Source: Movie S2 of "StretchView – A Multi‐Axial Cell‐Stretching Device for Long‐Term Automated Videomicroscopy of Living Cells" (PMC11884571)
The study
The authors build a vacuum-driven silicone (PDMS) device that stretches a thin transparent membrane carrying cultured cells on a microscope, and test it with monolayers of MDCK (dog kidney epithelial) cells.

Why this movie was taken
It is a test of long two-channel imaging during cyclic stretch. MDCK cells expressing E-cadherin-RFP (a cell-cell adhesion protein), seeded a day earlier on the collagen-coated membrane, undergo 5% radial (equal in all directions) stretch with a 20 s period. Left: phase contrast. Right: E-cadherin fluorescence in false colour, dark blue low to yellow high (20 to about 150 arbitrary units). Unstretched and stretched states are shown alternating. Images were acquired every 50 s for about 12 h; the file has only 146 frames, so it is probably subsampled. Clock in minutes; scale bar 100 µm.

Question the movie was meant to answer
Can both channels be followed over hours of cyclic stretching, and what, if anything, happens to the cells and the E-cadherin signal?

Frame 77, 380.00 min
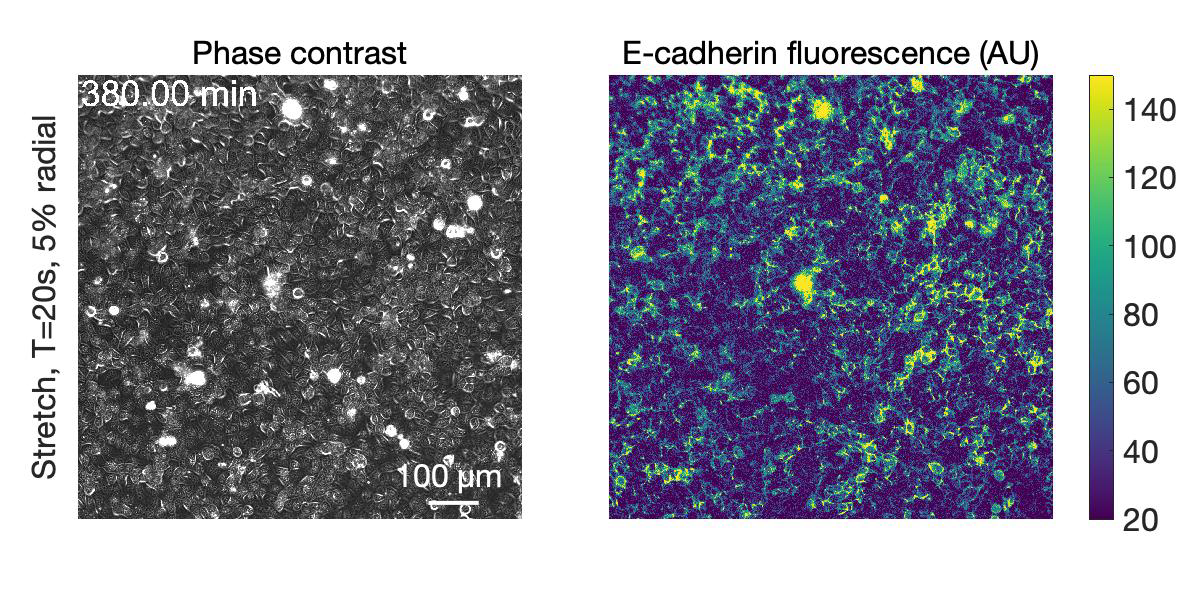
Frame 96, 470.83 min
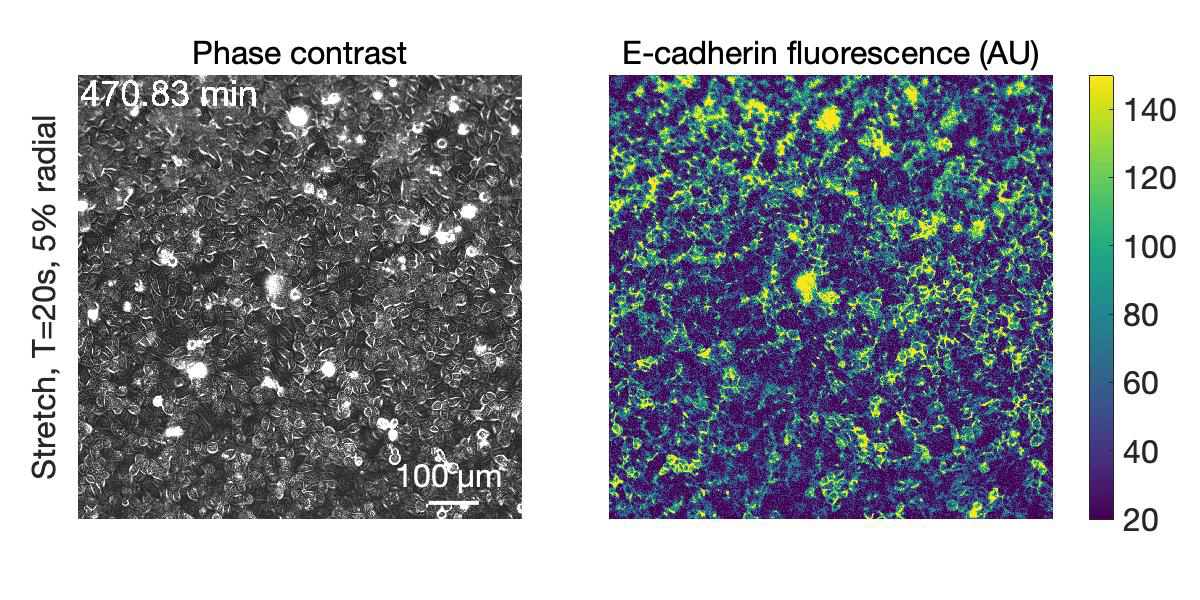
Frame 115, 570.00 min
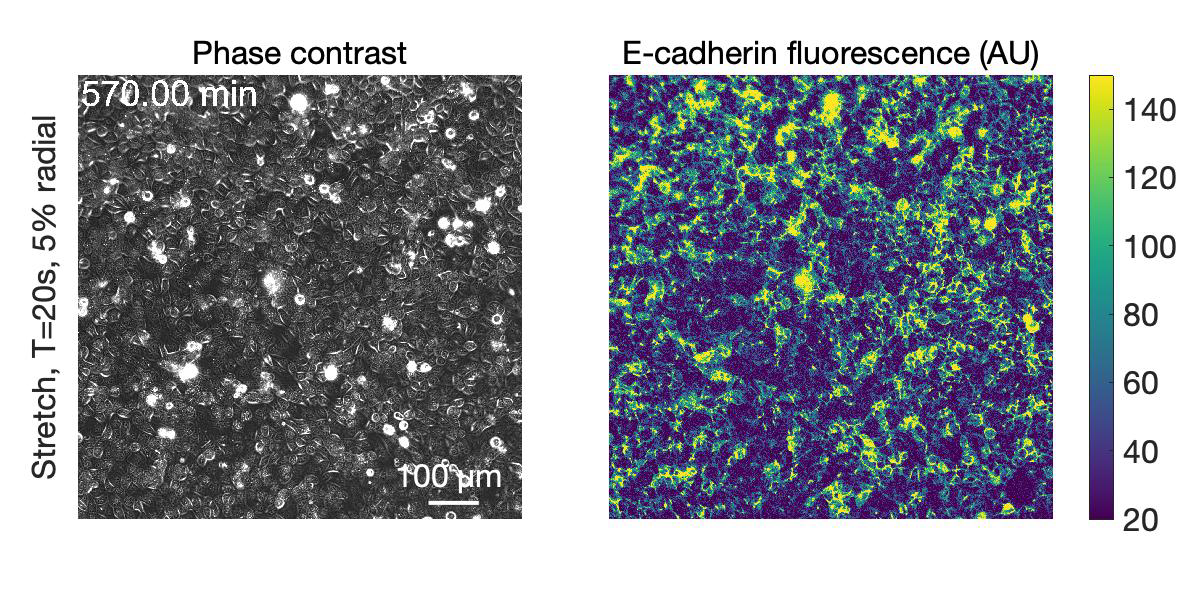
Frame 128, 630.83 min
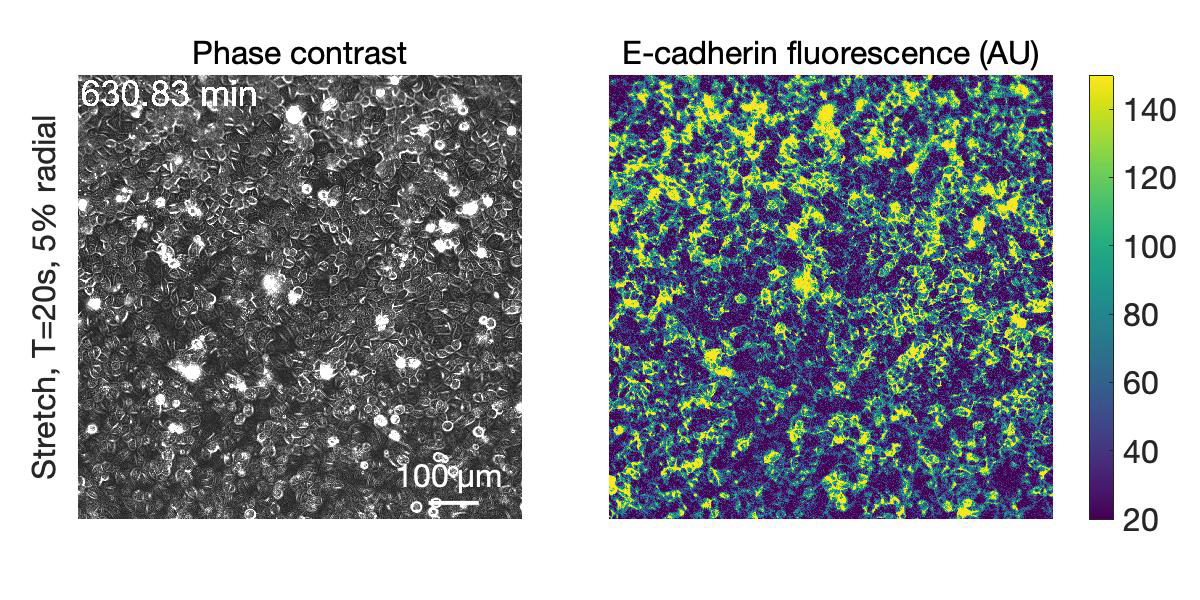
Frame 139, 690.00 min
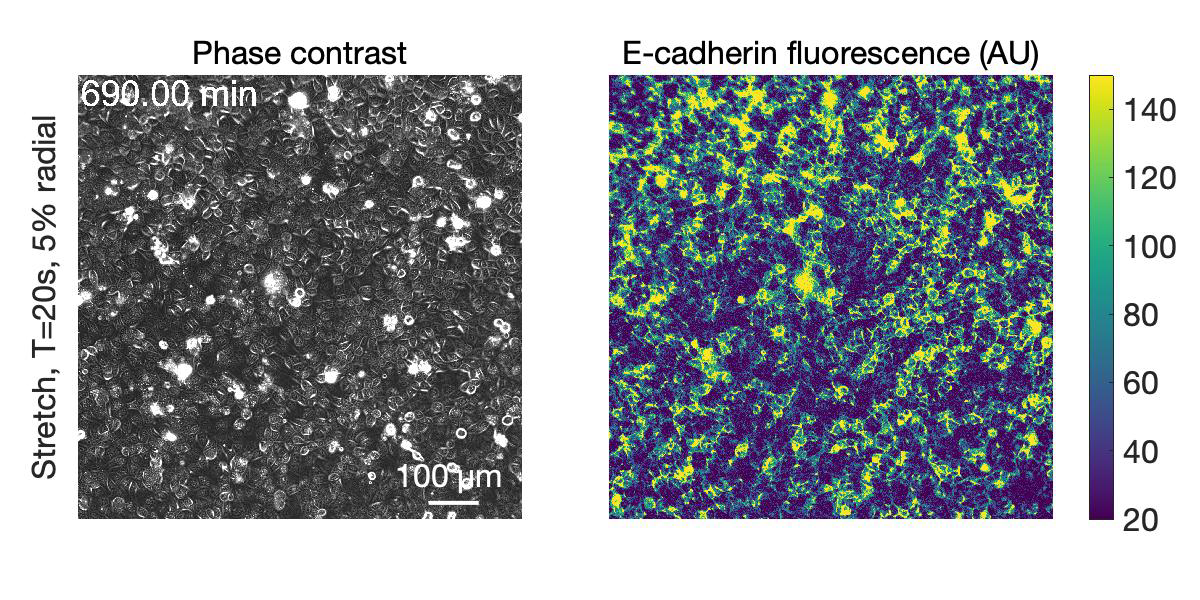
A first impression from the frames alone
Cells fail next to cells that failed earlier: loss looks clustered and sequential. Seen: a companion of the central remnant is ring-like from about 350 min and compact by 580 min, and a second ring forms against it by about 620 min. Above centre, a new ring appears by 410 min beside an older one. Below and right of centre, one cell rounds by about 510 min and its neighbour condenses by 540 min. Farther up, a ring seen by 680 min beside an older ragged body is itself ragged by 720 min. Known: in epithelia including MDCK, dying cells can trigger ERK pulses that temporarily protect neighbours, which would space deaths out. Inference: repeated adjacent failure suggests the opposite, perhaps a local stress concentration at a poorly sealed site, a shared weak clone, cue spread from a corpse that is not cleared, or sisters failing together. Loose bodies also gather after extrusion, so only the place of first rounding counts.

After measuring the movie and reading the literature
Neighbouring cell losses look like chance pairs
In one stretched sheet of kidney cells, 15 of 60 cells that rounded up did so within 40 µm of an earlier rounded body, against about 11 to 13 expected by chance, and nearby events were not closer in time than shuffled ones.

What could not be tested comes first: there is no death marker, no ERK or caspase signal, and no unstretched field large enough for comparison. The conclusion concerns one field of one recording.

Epithelial sheets lose cells one at a time, and signals from a dying cell can briefly protect its neighbours. The reader suspected the opposite here: cells failing next to cells that had failed earlier. The individual events are genuine. In unstretched frames, the named pairs form in place: a ring beside the central remnant that becomes compact and is joined by a second ring on almost the same spot; two rings above centre; two lower-right cells that brighten about 40 min apart. Some details weaken the claim. The 'farther up' ring is about 48 µm from the older body, and the right-hand cluster rearranges, so its present neighbours are not all birthplace neighbours.

The question is whether such pairs exceed chance. I kept 60 in-place first roundings plus six starting bodies. Fifteen of the 60 arose within 40 µm of an earlier body. Random placement gives 11.1, range 6 to 17; placement respecting density differences gives 12 to 13. If losses were sequential, near neighbours should also be close in time. They are not: shuffling times gives 4.9 pairs within 40 µm and 120 min, and 5 are seen. The rate was steady for 12 h. Had a fifth of events been seeded by a neighbour, the spatial test would have caught it 85% of the time; a tenth would usually be missed.

Several measurements lean the other way. Every short-range curated count is above its uniform mean. Assuming wider minimum spacing gives p=0.047. An uncurated list of 70 tracks, which still contains fragments, shows a weak spatial excess (p=0.01 to 0.04), though again no link in time (p=0.93). Future sites are brighter than their surroundings hours ahead, which would fit pre-existing piled or unhealthy patches rather than contagion; part of that signal may be the ring forming. Curation was unblinded.

In the parts read, the paper does not discuss cell loss in this movie; the only death data found concern a grease control in static wells. The nearest opened paper, on fly epidermis, shows truly clustered death against random simulations (PMC11472926); a spreading cascade is known in EGFR-mutant embryos (PMC10108703). Here the best reading is near-random rounding in a filling field, where chance neighbours accumulate. The pairs are seen; the sequential pattern is not supported, and cause is untested.

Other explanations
1. Fixed weak or piled-up patches, a shared local cause without spread (about 18%). For: future sites already brighter than background, mean percentile 0.76 one hour before (n=48), 0.62 at 120 min (n=42, p=0.018) and 180 min (n=39, p=0.016); the lower-right pair rises from two granular patches seen beforehand; the weak uncurated excess is in space, not time. Against: little spatial excess after curation; the 30-60 min precursor may be the ring itself forming.
2. Contagion from a corpse or lost ERK protection (about 5%). For: central site reused; some close pairs. Against: short-lag pairs no commoner than with shuffled times. Mechanism untested.
3. Sisters failing together (about 3%, a few pairs only). For: two touching rings appear together at about 40 min near x268,y53. Against: 15 of the 19 listed pairs closer than 22 px lag by 100 min or more. Lineage not traced.
4. Drift or fragmentation of loose bodies: explains part of the right-hand cluster but not the other named pairs, which form in place.
5. Stretch-state or registration artefact: unlikely; one state used and drift small.

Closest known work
Nearest: PMC11472926 (opened). Drosophila larval epidermis switches from isolated to clustered apoptosis as EGFR/ERK protection falls, tested against random-order simulation. Same question and kind of test; there clustering exceeds chance, here it does not in the curated set; tissue and stretch differ. Nothing positive is left as new.
PMC10108703 (opened): in EGFR-mutant fly embryos sporadic extrusion starts a cascade. Real spread, unlike here.
PMC12571905 (opened): MDCK live-cell extrusion follows brief shrinkage of low-energy crowded cells; passages read concern which single cells leave, not clustering.
PMC11308913 (abstract only): apoptosis-induced ERK waves in MCF10A.
PMC8590049 (abstract only): FGF2 from stressed cells protects neighbours.

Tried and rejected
Bright-blob and ring detectors with tracking and galleries to remove text, fragments and transient halos. Uniform and two smoothed-density nulls, time permutation; spacing of 4, 8 and 10 px and contagion simulations as positive control; uncurated set and precursor brightness. The static and uniaxial fields are too small for a clustering comparison. No paper on stretch-induced clustering of extrusion surfaced. No correction was made for the many tests; the two lowest clustering p values come from the uncurated set.

